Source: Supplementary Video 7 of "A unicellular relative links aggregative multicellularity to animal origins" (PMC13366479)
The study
The authors culture the marine, bacteria-eating filasterean Ministeria vibrans with different bacteria, film the cultures, and ask whether and when its cells form multicellular groups. They also sequence RNA over time.

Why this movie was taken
Most of the work uses one strain (Tong). This movie shows a second environmental isolate, L27 (DSM 114853), in xenic culture, meaning with the mixed bacterial community it came with. A second protist in the original stock had been removed by dilution. Cells were diluted into fresh 5% seawater complete medium. The methods for aggregate-area imaging describe ultra-low-attachment 96-well plates and a 4x objective on an automated plate imager. Single greyscale transmitted-light panel, no fluorescent marker; material in the well appears darker than the background. The printed clock runs from 0 to 72 h; 37 frames, so about 2 h apart if evenly spaced (the general methods say 3 h). Scale bar 1000 µm.

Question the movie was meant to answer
How are the cells of this isolate distributed over three days with their own bacteria, and does that change with time?

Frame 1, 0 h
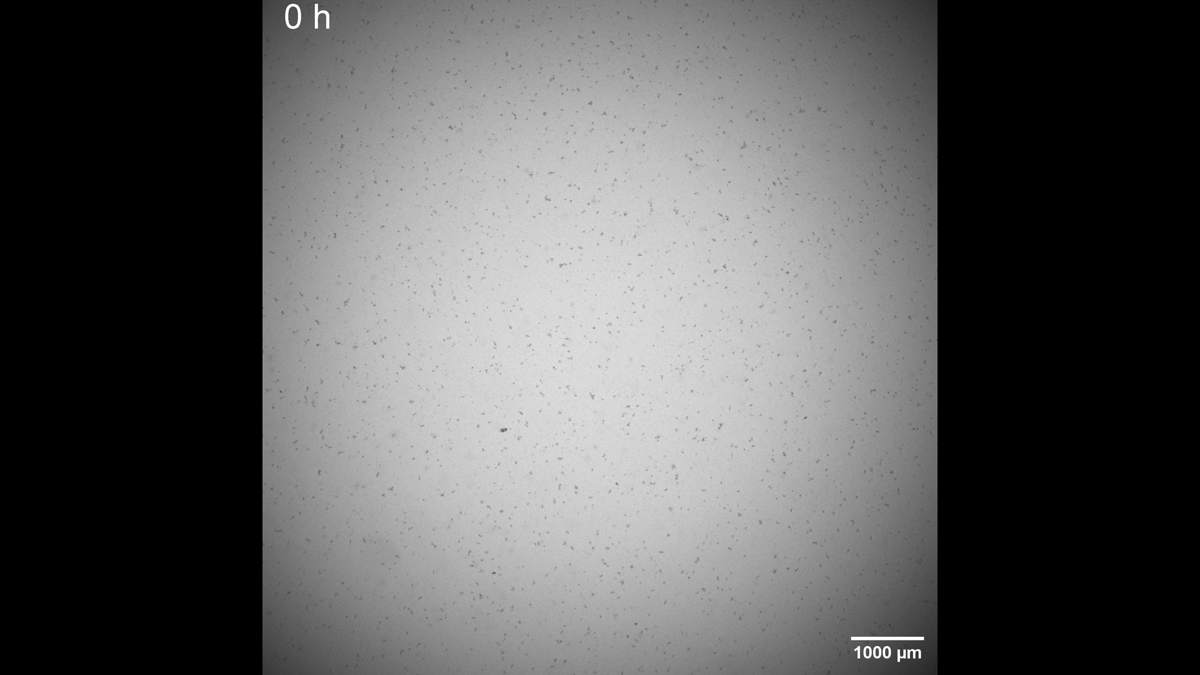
Ministeria vibrans is a filasterean, a close unicellular relative of animals and choanoflagellates. Its cells are known to be only about 4-5 µm across, with fine radiating microvilli, and they engulf bacteria; strain L27 has a beating flagellum but lacks the attachment stalk seen in another strain [PMC7147346]. In this well, L27 shares fresh 5% seawater complete medium with its native bacterial community. The medium feeds the bacteria and the bacteria feed the protist, so prey supply, bacterial signals and cell density can all shift over three days. In the related filasterean Capsaspora, cells actively aggregate in response to external lipid cues [PMC13171883]. Here the test is whether L27 cells stay dispersed or gather into groups, on a low-attachment surface that should favour cells sticking to each other over sticking to plastic.

At 0 h the population is dispersed: hundreds of small dark specks are scattered fairly evenly, with no large masses or cleared zones. Most look alike and lie singly or in pairs and short chains. They read as about 20-35 µm against the printed bar, but that is the limit of what this image resolves, and the bar would also make the field (about 9 mm) wider than a 96-well, so lengths may be overstated. Each speck could therefore be one cell or a very small clump. One denser particle of about 100 µm could be a clump or debris. Bacteria are unresolved, so growth and species composition cannot be read directly.

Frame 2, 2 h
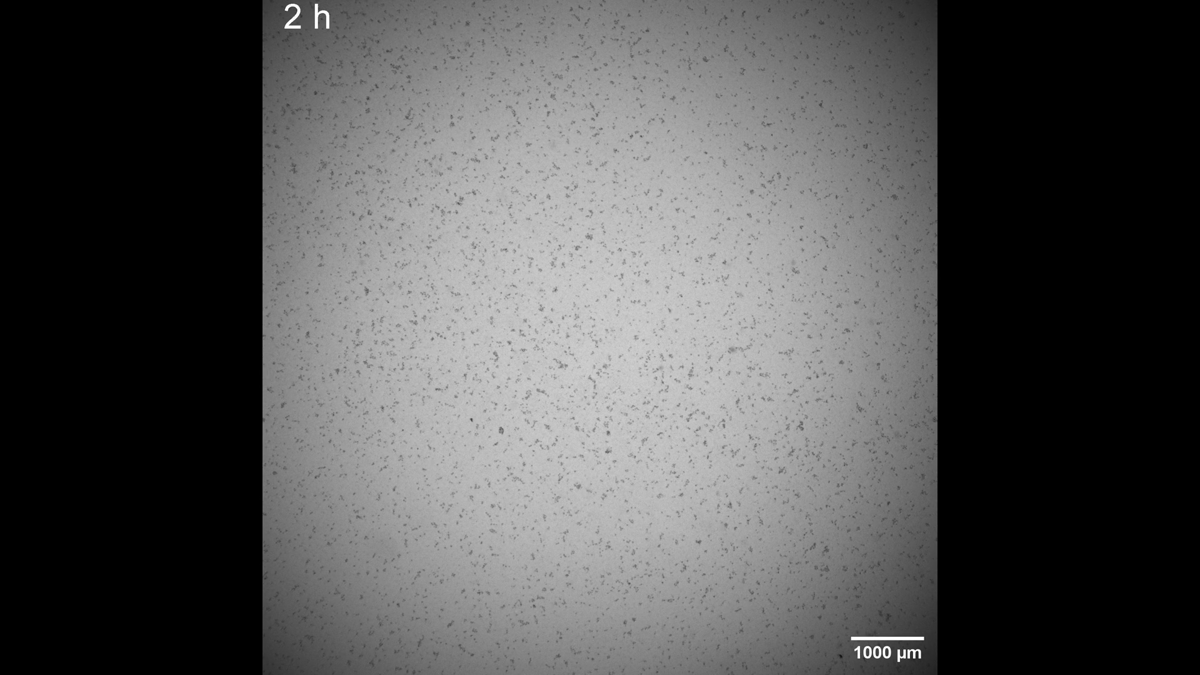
The L27 population is still dispersed, but far more of it now lies in the focal plane at the well bottom: dark specks are about two and a half times as numerous as at 0 h, across the whole field. Settling from the medium is the likeliest cause. A 4-5 µm cell probably sinks only a few millimetres in an hour or two, and small clumps sink faster. Division is not needed for such a rise: in the companion movie of the Tong strain with DNA replication blocked by aphidicolin, specks also multiply over the first hours. Bacterial growth could add some material here.

Most specks are still the same small units as at 0 h, now joined more often into short chains and irregular patches near 100 µm. Cells that land close together may be sticking on contact, since the low-attachment plastic gives them little else to hold. Crowding alone could look the same, so this is not yet evidence of active aggregation: no clear zones have opened around the clusters.

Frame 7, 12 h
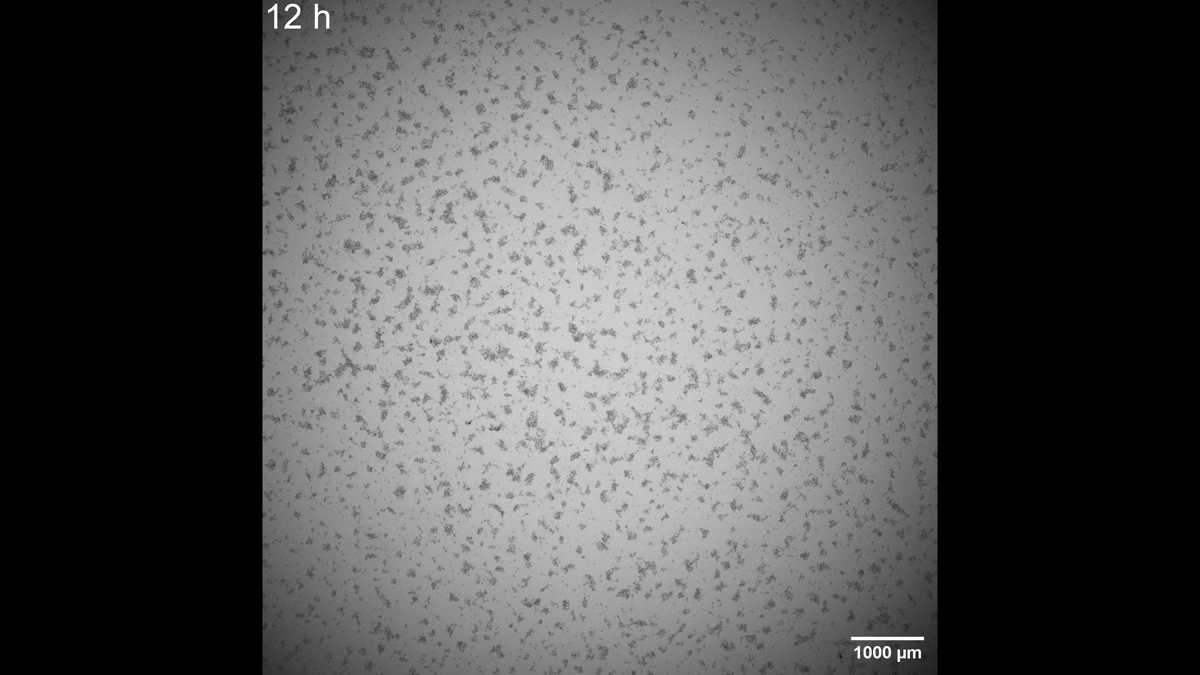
The L27 population is gathering into multicellular-scale groups. Little changes until 4 h, then clusters become clearly larger and darker by 6 h and keep enlarging and joining more gradually. By 12 h the groups are mostly about 70-160 µm across by the printed bar, with a few joined patches several hundred µm long, and separate objects have fallen by almost half since 4 h as the fine specks join up. Clear ground now separates the groups, which crowding alone would not produce and which was missing at 2 h.

The groups look like loose heaps of small grains about as big as the specks that were scattered at the start, which is what joining of those units would give. They form throughout the well rather than around one centre, so neighbours are probably merging over short distances, sticking on contact through cell surfaces or microvilli. Their lobed outlines suggest clumps that have not compacted. Material in the field has also increased, total darkness rising by about half since 4 h, so further settling, division or bacterial growth probably contributes. Bacterial flocs could trap cells passively, and this movie cannot separate that from active aggregation.

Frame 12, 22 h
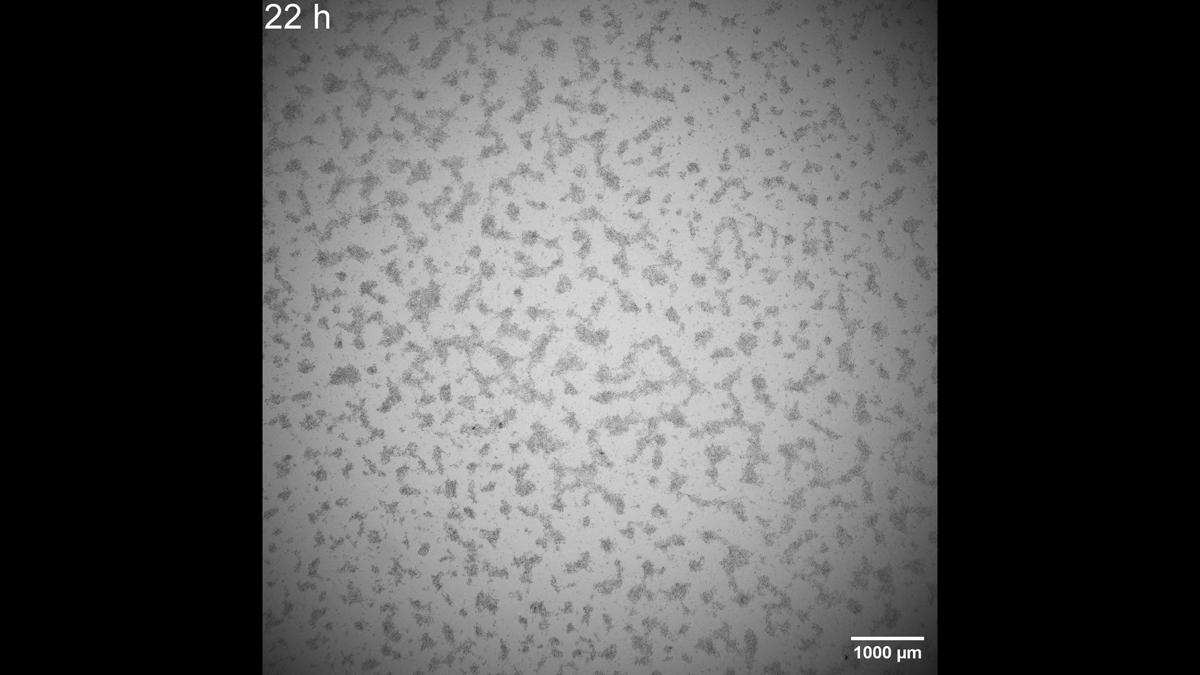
The L27 groups are now spreading and linking sideways into loose bands and branched networks rather than rounding up into compact balls. The change is steady from 12 h to 22 h: neighbouring groups bridge, the number of sizeable groups falls by about half, and many patches reach 150-300 µm, with some joined bands exceeding 1 mm by the printed bar. Most stay near their earlier positions, which fits local joining and growth in place better than long-range migration toward a few centres.

The patches cover about a third more of the well but look paler, while total darkness rises only about 10-15%, so cells have probably spread into a thinner, looser layer. Grains can still be told apart within many patches up to 20 h, so loss of focus does not explain the early paling, although slight defocus may add to it at 22 h. Weak, reversible contacts between cells would allow such rearrangement. Cell division fuelled by bacterial prey probably contributes by this time. In the gaps the small clumps become fewer, probably because they join the patches, leaving finer, fainter dots that may be single cells, released cells or growing bacteria. Bacterial film linking the patches remains possible.

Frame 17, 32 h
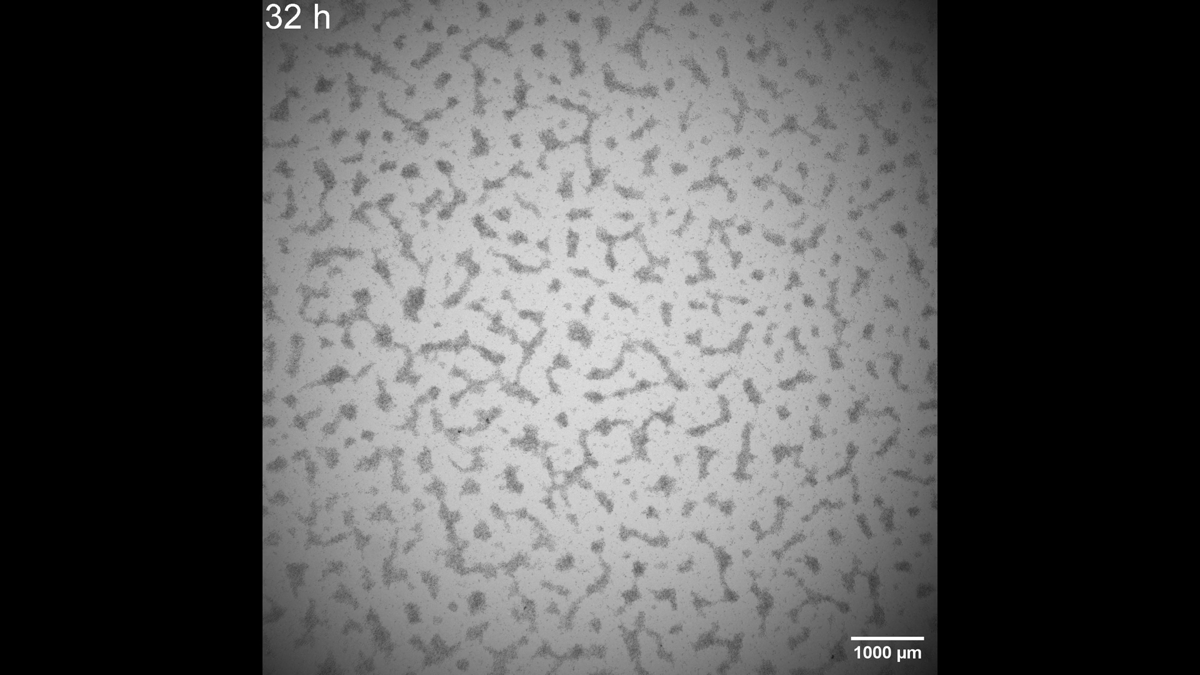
The L27 groups now pull together: the loose, spread layer seen at 22 h was a passing stage. Until about 26 h, neighbouring small clumps, especially those in the lower left that were still separate, keep joining into broad, pale patches. From about 28 h, these patches narrow and darken into strands roughly 100-150 µm wide, with smoother edges and denser knots; the lower left condenses last. Gaps widen between them while total darkness rises only about 15%, so material is mainly piling up and packing more tightly rather than simply increasing.

Some bridges thin or break while others straighten into links up to about 1 mm long. Once shifts of the whole field are discounted, most groups stay within about 20-45 µm of where they were, so rearrangement is local. Cells probably gain contacts by pulling on neighbours or crawling over them, giving the network something like tension, although this is a guess without resolved cells. A bacterial matrix that contracts could look similar, but simple settling would not withdraw spread edges. Fine specks persist between groups, so recruitment is incomplete.

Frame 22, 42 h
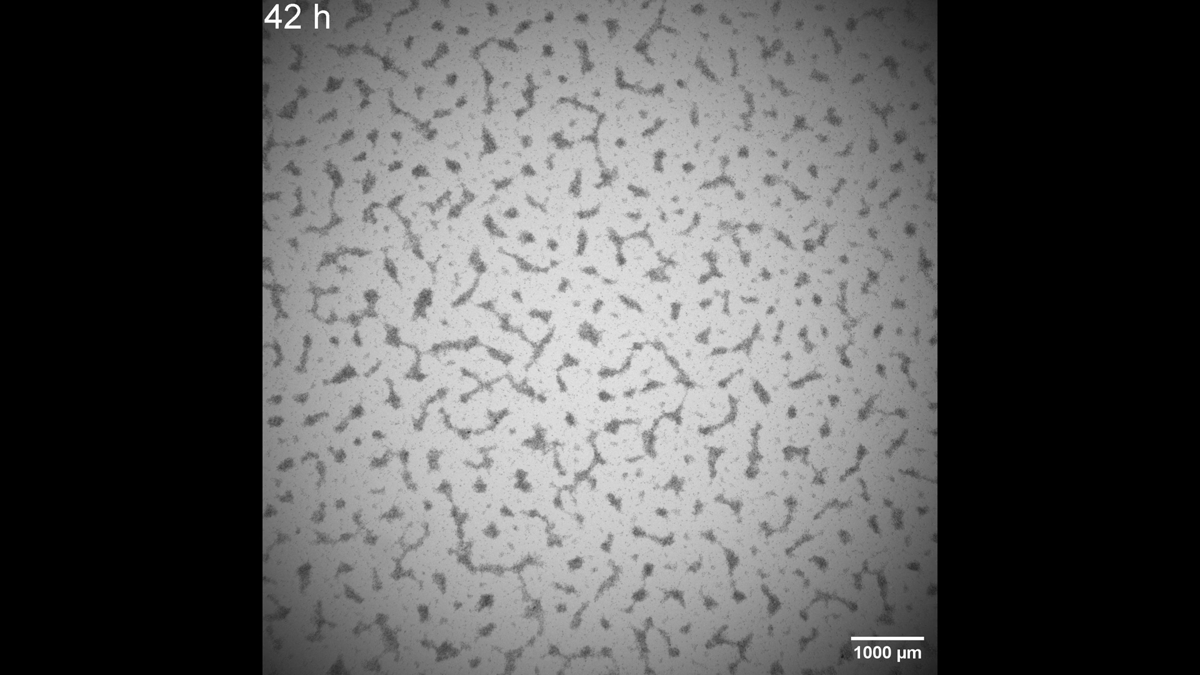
The L27 groups keep condensing without merging into fewer large masses. Their strands thin from a typical 115 µm to just under 100 µm and darken, and their fuzzy margins draw in, mostly by 38-40 h with little change afterwards. Some bridges fail: a side branch in the central network separates from the strand below it by 36 h, and a nearby link about 1 mm long splits into a row of short clumps by 38-40 h. Cohesion probably pulls cells toward thicker knots until the thin necks between them give way. Yet many long strands survive, so the contacts resist full rounding.

Less ground is covered while the total darkness of the field holds or rises slightly, which fits tighter packing of the same material; net loss of cells from the edges is not needed to explain it. Fine specks persist in the gaps and look slightly coarser, perhaps as small clumps, though sharper focus could exaggerate this. The whole pattern shifts together by about 100 µm, which is probably plate positioning: groups barely move relative to one another.

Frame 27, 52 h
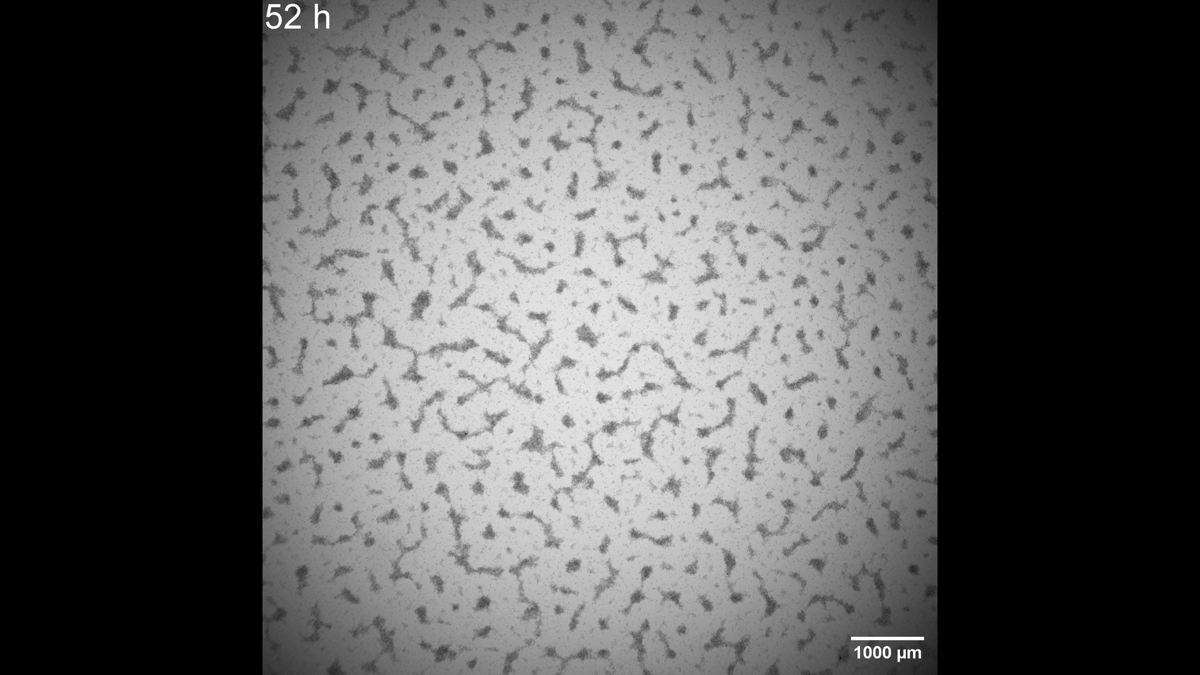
The L27 groups have nearly stopped rearranging. From 42 to 52 h almost every clump and strand can be matched to its earlier self, with no new large masses and no general dispersal. The main change is the slow failure of a few thin necks: the thread joining the central arch to the strand below it fades and parts, and the long strand near the bottom of the field opens a gap. Thicker stretches persist, so the amount of cell-cell contact across a link probably decides whether it holds.

Strongly cohesive, fluid groups would be expected to keep rounding up and fusing. These stay irregular, so contraction has probably stalled against cell-cell contacts, attachment below or a bacterial matrix. Less prey could also slow the cells, though that is a guess. Margins look slightly looser and grainier, perhaps from cells shifting or leaving at the edges, but the change is close to focus variation. In the gaps, small clumps become modestly more numerous among the fine specks, so cells there may be gathering with each other, dividing or being shed, rather than joining the large groups.

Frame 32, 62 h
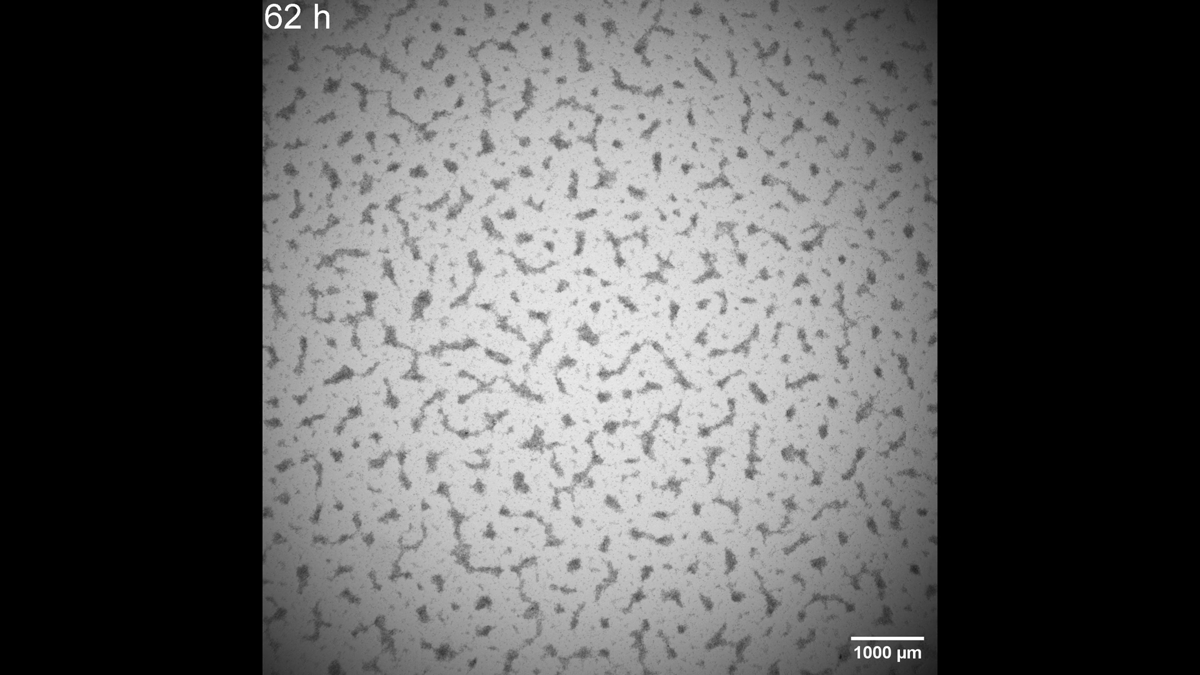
The L27 groups stay in place while their weakest connections keep failing. Nearly every clump present at 52 h is still identifiable, with no long-range gathering or general dispersal. In the central network, the branched strand thins through 56-58 h and separates into two pieces by about 60 h. The strand hanging below the upper central arch also loses its lower clump, a long vertical strand toward the left edge parts by about 56 h, and a short bar below the central arch divides into two more rounded clumps.

Local cohesion probably still draws material away from thin necks, but cells leaving or dying there, or loss of bacterial matrix, could also break them. Thicker strands persist, so the pattern is a slowly fragmenting network of stable groups. Thinness alone does not doom a link: at the upper left, a fine thread between a clump and a strand, already present at 42 h, stays intact while thicker links fail, so the pull across each link or its makeup may matter too. The specks in the gaps look slightly coarser, possibly small clumps or shed cells, but over these ten hours the change is close to focus variation.

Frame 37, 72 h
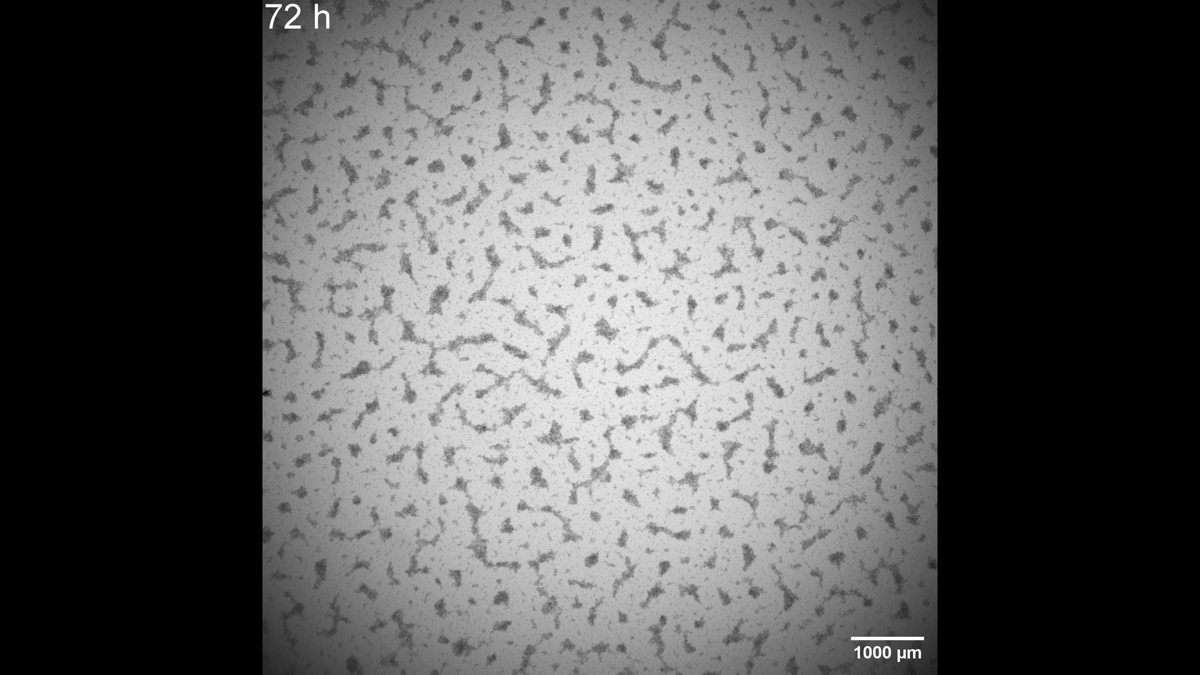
The L27 population ends the three days as a stable field of multicellular-scale groups. From 62 to 72 h, nearly every clump, hook and arch keeps its shape and neighbours. The whole pattern, fine specks included, shifts together by about 230 µm, which fits plate positioning better than cell migration.

Rearrangement among the large groups is confined to thin places: near the lower left edge, an upright strand separates from the hooked clump at its top by about 70 h, while the thicker central arch and the fine upper-left thread hold. Between the groups, small clumps become about a fifth to a third more numerous while the number of large groups stays level. They may be free cells gathering or dividing, or pieces shed from groups, whose margins look slightly looser and grainier, perhaps as prey declines. There is no general dispersal.

Overall, dispersed specks gathered by 6-12 h, spread and linked by about 22 h, then condensed by about 40 h and slowly fragmented at thin links. The timing shows a lasting change in distribution, but unresolved cell behaviour and native bacteria leave open how much is active protist aggregation.

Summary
Ministeria vibrans L27 cells, about 4-5 µm across, eat the bacteria they are cultured with, so prey, cell density and bacterial signals can all change as the culture ages. At 0 h the population was dispersed as small, similar specks, each a single cell or very small clump, and by 2 h many more had apparently settled. Clusters enlarged clearly by 6 h, and by 12 h most were about 70-160 µm across by the printed bar, grainy heaps of speck-sized units with clear ground between them, probably because neighbours stuck together on contact. By 22 h the groups had spread steadily into paler patches and linked into bands, with cell division and bacterial growth possibly adding material. From about 28 h they narrowed and darkened into strands, condensing until about 40 h without losing total material, as if cohesion were drawing cells toward thicker knots. Thin bridges then failed one by one, while most groups held their shape and neighbours to 72 h and small clumps slowly multiplied between them. The groups neither dispersed nor collected into one mass, so local contacts, possibly with bacterial matrix, stabilised many separate groups.

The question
The movie answers the question partly. It shows clearly that the distribution changes: scattered specks at 0-2 h become separate clusters by 6-12 h, linked patches by 22 h, condensed strands and clumps by 32-42 h, and a slowly fragmenting but lasting field of groups at 52-72 h. Fine specks remain between groups throughout, so gathering is incomplete. The movie does not show what the groups are made of or how they form. There is no bacteria-only control, so active aggregation, clonal growth, settling and trapping in bacterial flocs cannot be separated here. Companion movies help: the same isolate with a single bacterium also forms groups, so the mixed community is not required, and Tong cells treated with aphidicolin to block division still gather into fewer, larger clusters without a rise in total material. The second is a different strain with a different bacterium. This movie shows one well, and its bar implies a field wider than a 96-well, so relative sizes are safer than absolute ones.

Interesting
First, the groups spread by 22 h and then condensed by about 40 h. Cells may strengthen their contacts or pull on neighbours as conditions change; a contracting bacterial matrix is an alternative. I am fairly sure of the sequence, but not the cause. High-magnification imaging with membrane and bacterial labels, with and without actin or myosin inhibitors, would test this.

Second, condensation stalled before the groups rounded up, and many thin necks broke while thicker strands held. With a single bacterium, the same isolate gathers later, between 12 and 22 h, but accumulates far more material and makes broad, smoother masses covering about half the field. L27 can therefore form fuller groups; less protist growth, or attachment to native bacterial matrix, may hold them back here. I am confident of the pattern, less so of the mechanism. Counting cells, swapping bacteria, and adding matrix-degrading enzymes could show which matters.

Third, fine specks persisted between stable groups for three days, and small clumps among them increased from about 42 h. They could be cells that do not join, cells shed from groups, or bacteria. My confidence in their identity is low. Mixing differently labelled L27 cells and tracking them would measure joining and leaving, and also separate aggregation from clonal growth.

